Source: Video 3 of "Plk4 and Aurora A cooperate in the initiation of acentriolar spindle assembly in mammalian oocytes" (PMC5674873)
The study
The authors film mouse oocytes, which have no centrioles, as they resume meiosis I after prophase arrest. They use kinase inhibitors and inhibitor-resistant kinase mutants to test what Aurora A and Plk4 do in microtubule growth and spindle formation.

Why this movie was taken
VX-680 (1 µM in the related figure) inhibits both Aurora A and Plk4, and also some other kinases. Four rows, top to bottom: control; VX-680; VX-680 plus VX-680-resistant Aurora A (G229L); VX-680 plus Aurora A G229L and inhibitor-resistant Plk4 (G95R). The mutants are expressed from injected mRNA. Left column: EGFP-EB3 (green, growing microtubules) and histone H2B-mRFP (red, chromosomes). Right column: EGFP-EB3 alone, inverted, so dark means more signal. Spinning disk confocal stacks, 20 planes 3 µm apart, every 15 min. The printed clock is hours:minutes from nuclear envelope breakdown, 00:00 to 04:00. No scale bar is visible in the frames supplied.

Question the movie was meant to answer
How do microtubules and chromosomes behave after nuclear envelope breakdown in each of the four conditions, and do the conditions differ?

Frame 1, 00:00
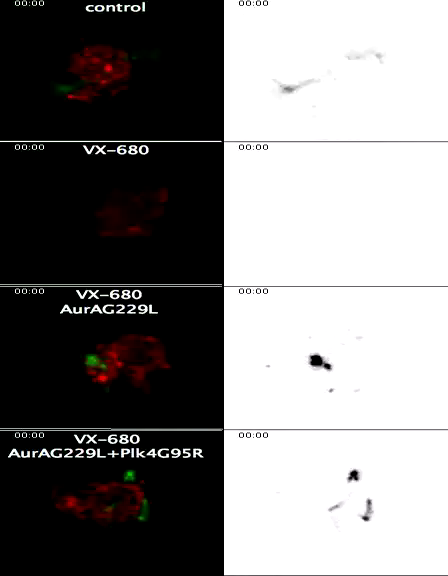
A mouse oocyte must build its first meiotic spindle without centrioles. In other work, acentriolar microtubule-organizing centres (MTOCs), carrying pericentriolar proteins and γ-tubulin, supply microtubules around the nucleus, are stretched and fragmented near nuclear envelope breakdown, and later sort into two poles. Chromatin adds a second source, through Ran-GTP and related signals that release assembly factors. Aurora A supports MTOC activity, and Plk4, best known for centriole duplication, is here tested for a role without centrioles. VX-680 blocks both; restoring Aurora A alone, then with Plk4, asks what each contributes, although other inhibited kinases stay blocked.

At breakdown no oocyte has a spindle. H2B-marked chromatin still fills a nucleus-sized territory with brighter clumps, probably pericentromeric heterochromatin, rather than a compact chromosome mass. EB3, which binds growing plus ends, shows the control oocyte polymerizing microtubules from two drawn-out patches on opposite sides of the chromatin, consistent with MTOCs being stretched. The VX-680 oocyte has no detectable growth, though its H2B is also dim, so weaker reporter expression could contribute. With Aurora A restored, growth concentrates in one compact focus with small satellites; with Plk4 added, there are several foci, some elongated. With one oocyte per condition, that last difference may be chance.

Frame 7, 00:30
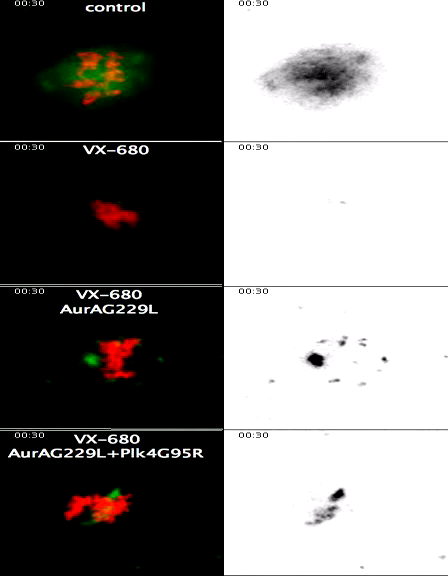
The control oocyte has switched on microtubule growth throughout the former nuclear region. By 00:15, EB3 filled an array with a focus near each end, and by 00:30 growth is densest around the chromosomes. This fits breakdown exposing chromatin-derived assembly signals to cytoplasmic tubulin, with branching probably amplifying it, though MTOC-derived microtubules may also contribute. The two foci sit where the two patches lay, so this early elongation need not mean bipolarity: allowing for the movie's sideways stretch, length over width already falls from about 1.9 to 1.3.

In VX-680, chromatin still condenses, so compaction proceeds without a visible array. It collapses into one small mass, while control chromosomes stay spread, presumably held apart by microtubules. Its H2B is now bright, making weak H2B expression a poorer explanation for the earlier dimness; EB3 shows only faint specks.

Aurora A alone sustains one compact focus beside the chromosomes and scattered satellites, but no array among them. With Plk4 added, a strong focus persists and a streaky patch of growth lies among the chromosomes, near where drawn-out foci lay at breakdown, so it may still be MTOC-derived. Total EB3 is similar in the two rescued oocytes and far below control, so Plk4 has not yet visibly raised growth.

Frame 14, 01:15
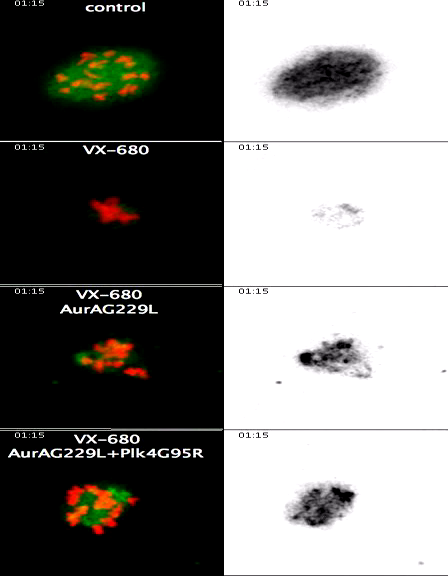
The control oocyte has moved from starting microtubule growth to spacing its chromosomes. The EB3 array rounds up by 00:45, so the early elongation was not a lasting axis, then lengthens again into a dense, fairly even ellipsoid. H2B shows compact, separate bodies, probably bivalents, whose spread along the array grows by more than half while their spread across it hardly changes. Expanding microtubules and chromosome-bound motors probably push them apart; the projection cannot show whether they lie on the array's surface.

In VX-680, faint EB3 appears around the chromatin by 00:45 but barely strengthens, and the chromosomes stay clumped. Residual chromatin-linked assembly therefore survives, without enough microtubules to separate them.

With Aurora A alone, growth stays at the focus and satellites through 00:45, then spreads among the chromosomes by 01:00, forming a wedge with one dominant apex by 01:15. The earlier absence of an array was thus a delay. With Plk4 added, growth spreads by 00:45 and becomes a fuller, rounded mass, with chromosomes opening around it. Its lead is only about 15 minutes, one imaging interval, so it fits faster assembly with active Plk4 but could also come from when breakdown was scored or from differences between oocytes.

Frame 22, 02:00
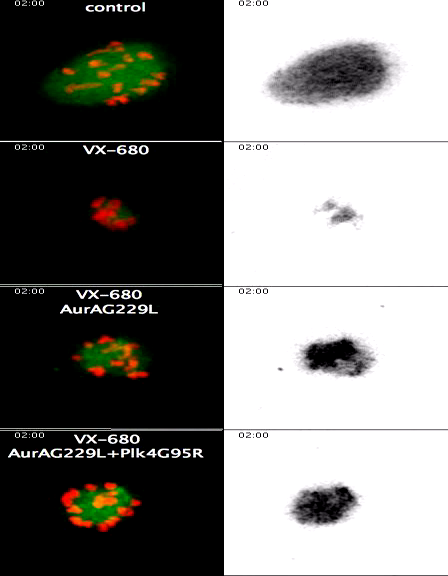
The control oocyte has largely finished assembling microtubules and is now spreading its chromosomes over them. Total EB3 rises by only about a tenth, while the array lengthens modestly and tapers more at one end. The bivalents disperse almost from end to end by 01:45, then begin to draw back slightly by 02:00. Several are drawn out along the long axis, suggesting poleward pulling, but they remain scattered rather than aligned at an equator.

With Aurora A alone, assembly catches up. Growth at the apex and a second dense patch strengthen and merge by 02:00, so the apex was not a lasting pole. The chromosomes disperse around and over this lopsided mass, as expected if microtubule growth supplies the separating force. With Plk4 added, the array barely enlarges, but its foci blend into a more even ball with many chromosomes at its rim. The two arrays already have similar extents by 01:30, so any Plk4 effect here is on early speed, not final amount. Both cover only about two fifths of the control area at 02:00, perhaps through incomplete rescue or other inhibited kinases.

In VX-680, sparse growth gathers into two weak patches and the chromatin clump loosens slightly, so residual assembly is slow but active.

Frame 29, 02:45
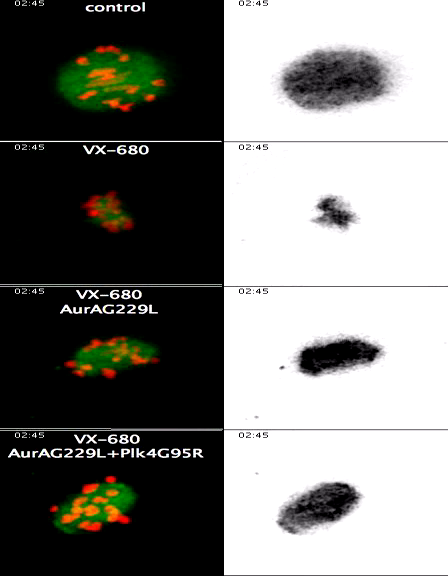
Both rescued oocytes now break symmetry, turning rounded microtubule masses into elongated, probably bipolar arrays. With Plk4 added, the EB3 ball stretches from 02:15; with Aurora A alone, the array is still round at 02:15, then lengthens and narrows by 02:45. In other mouse oocytes kinesin-5 sliding turns a spherical spindle into an elongated one (PMC12457643), so sorting of existing microtubules probably matters here, perhaps with dynein-dependent pole gathering. With Plk4, most chromosomes leave one end and gather toward the middle, perhaps early congression, although outliers remain. With Aurora A alone, chromosomes still lie along the sides and near both ends, so axis formation does not guarantee alignment.

The control oocyte starts congression: its bivalents leave the array's ends, and their spread along the axis shrinks from about 86 to 70 percent of its length by 02:45. Central bivalents stay drawn out along the axis while others form a loose belt around the middle, so alignment is incomplete. The array itself shortens, broadens and loses its taper, becoming rounder; spindle tilting could contribute.

In VX-680, EB3 strengthens steadily and its two patches join as the chromatin loosens further. Residual assembly is accumulating, but the small, irregular array has no clear axis.

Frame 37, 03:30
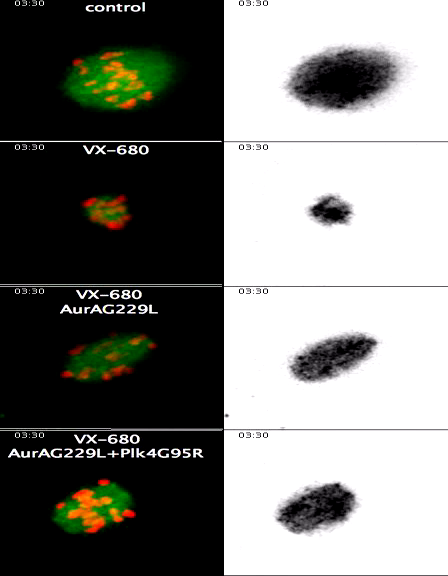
The control oocyte advances its congression, shifting its bivalents from a loose central belt into a broad oblique band across the array. Outliers remain near the ends through 03:15, then by 03:30 the ends are clear and the chromosomes span only about half the array's length. Opposing kinetochore pulls and chromosome-arm motors are probably balancing near the middle. EB3 also becomes denser centrally, suggesting more growing plus ends there.

With Plk4 added, most chromosomes merge into a central cluster by 03:00–03:15, supporting the earlier reading of congression, although outliers remain and the array shortens slightly. With Aurora A alone, the array lengthens to nearly twice its width and chromosomes span its whole length, lying at its ends and sides. Plk4 may therefore aid alignment, perhaps indirectly through earlier assembly, but one oocyte cannot establish this. Its EB3 looks fainter mainly because a nearly constant total spreads over a larger area, so microtubules need not be lost. H2B falls by about two fifths only in this oocyte, perhaps as chromosomes leave the imaged planes.

In VX-680, the irregular array rounds into a compact ball ringed by chromosomes, still without an axis: residual growth is being gathered, but not sorted into two poles.

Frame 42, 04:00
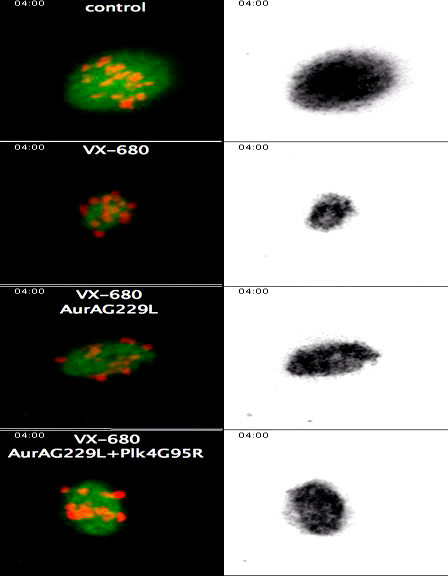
The control oocyte has stopped visibly enlarging its spindle and is refining chromosome position. EB3 still fills a broad ellipsoid, only about 1.3 times longer than wide, and bivalents in the oblique band are again drawn out along its axis, probably under opposing poleward pulls. They are not yet in a tight plate; in other mouse oocytes a plate is seen about six hours after breakdown (PMC2556383).

With Plk4 added, the elongated spindle turns sharply: its long axis swings by about 50 degrees between 03:45 and 04:00. It looks round at 04:00 only because the movie is stretched sideways; its true length is still about 1.5 times its width. Many chromosomes form a band across its middle, with others toward one end, so the axis persists while alignment stays incomplete. With Aurora A alone, the array turns more gently and tapers at one end. Its axis also holds, but chromosomes remain at its edges and beyond one end.

In VX-680, chromosomes separate further as the array grows by about a quarter and changes from a ball to a small oval by 04:00. This may be a late first step toward an axis, but one frame cannot show it lasts, and no clearly bipolar spindle has formed.

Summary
A mouse oocyte without centrioles builds its spindle from MTOC- and chromatin-associated microtubule growth, which motors then shape into an axis. At 00:00, EB3 marks growth at two drawn-out patches in control. By 00:30 growth surrounds the chromosomes, and by 01:15 it fills a large ellipsoid. Chromosomes disperse nearly end to end by 01:45, then congress from about 02:15; from 03:30 they form a broad band over half the array's length, still unaligned at 04:00.

Under VX-680, chromatin compacts into a clump while EB3 stays faint beyond 01:15. Residual assembly slowly makes a small ball by 03:30, oval at 04:00, and the chromosomes loosen around it.

With Aurora A restored, a compact focus dominates until growth spreads among the chromosomes around 01:00; the mass elongates by 02:45. With Plk4 added, growth spreads by 00:45, the mass elongates from 02:15 and many chromosomes move centrally. This spindle turns by 04:00 but stays elongated; the movie's sideways stretch hides that. Sliding and pole-gathering motors probably drive the elongation.

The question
The conditions differ, but the movie answers partly. Control assembles a large array quickly and disperses its chromosomes (00:30–01:45). VX-680 sharply delays and reduces assembly, leaving clumped chromosomes and an array about a quarter of control area at 04:00. Aurora A G229L restores focal growth at 00:00 and a substantial array by 01:30, so restored Aurora A recovers much of the loss. Adding Plk4 G95R brings growth around chromosomes about 15 minutes sooner (00:45–01:15), a single imaging interval; extents match by 01:30, and both stay near half of control at 04:00. The clearer late difference is position: chromosomes move centrally with Plk4 but span the whole array without it. In the study's other movies, oocytes given an Aurora A inhibitor or centrinone (a Plk4 inhibitor) build larger arrays sooner than this VX-680 oocyte. That fits cooperation between the two kinases, although VX-680 hits others too. With one oocyte per condition, uncertain expression and no Plk4-only rescue, Plk4's contribution here remains suggestive.

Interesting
1. Microtubules still accumulate slowly in VX-680, and chromosomes end up around the array. A Ran-dependent pathway may persist, or inhibition may be incomplete. Another movie of the study shows dominant-negative Ran reducing, not abolishing, the array left by an Aurora A inhibitor; elsewhere, altered Ran delays the first spindle's bipolarity without preventing a functional spindle (PMC2556383). The accumulation is clear, the cause uncertain. Dominant-negative Ran under VX-680, a dose series and phospho-Aurora A staining would separate these.

2. The Aurora A-only oocyte elongates its array by 02:45 yet leaves chromosomes near its ends and sides. Axis formation and alignment may be separable. Inhibition of Aurora B/C, which correct kinetochore attachments, cannot be the whole cause, because the oocyte with Plk4 added faces the same drug and gathers its chromosomes. Moderately sure of the pattern, unsure of the cause. Plk4 or Aurora B/C rescue in many oocytes, with kinetochore and cold-stable microtubule staining, would test it.

3. Growth starts from drawn-out patches in control but a compact focus with Aurora A alone; some foci are elongated when Plk4 is added. Plk4 might aid MTOC remodelling, but controls in two other movies of the study also start from one main compact focus, so chance is likely. Low confidence. Filming labelled Cep192 or pericentrin in many oocytes before and after breakdown, with selective Plk4 inhibition, would test it.

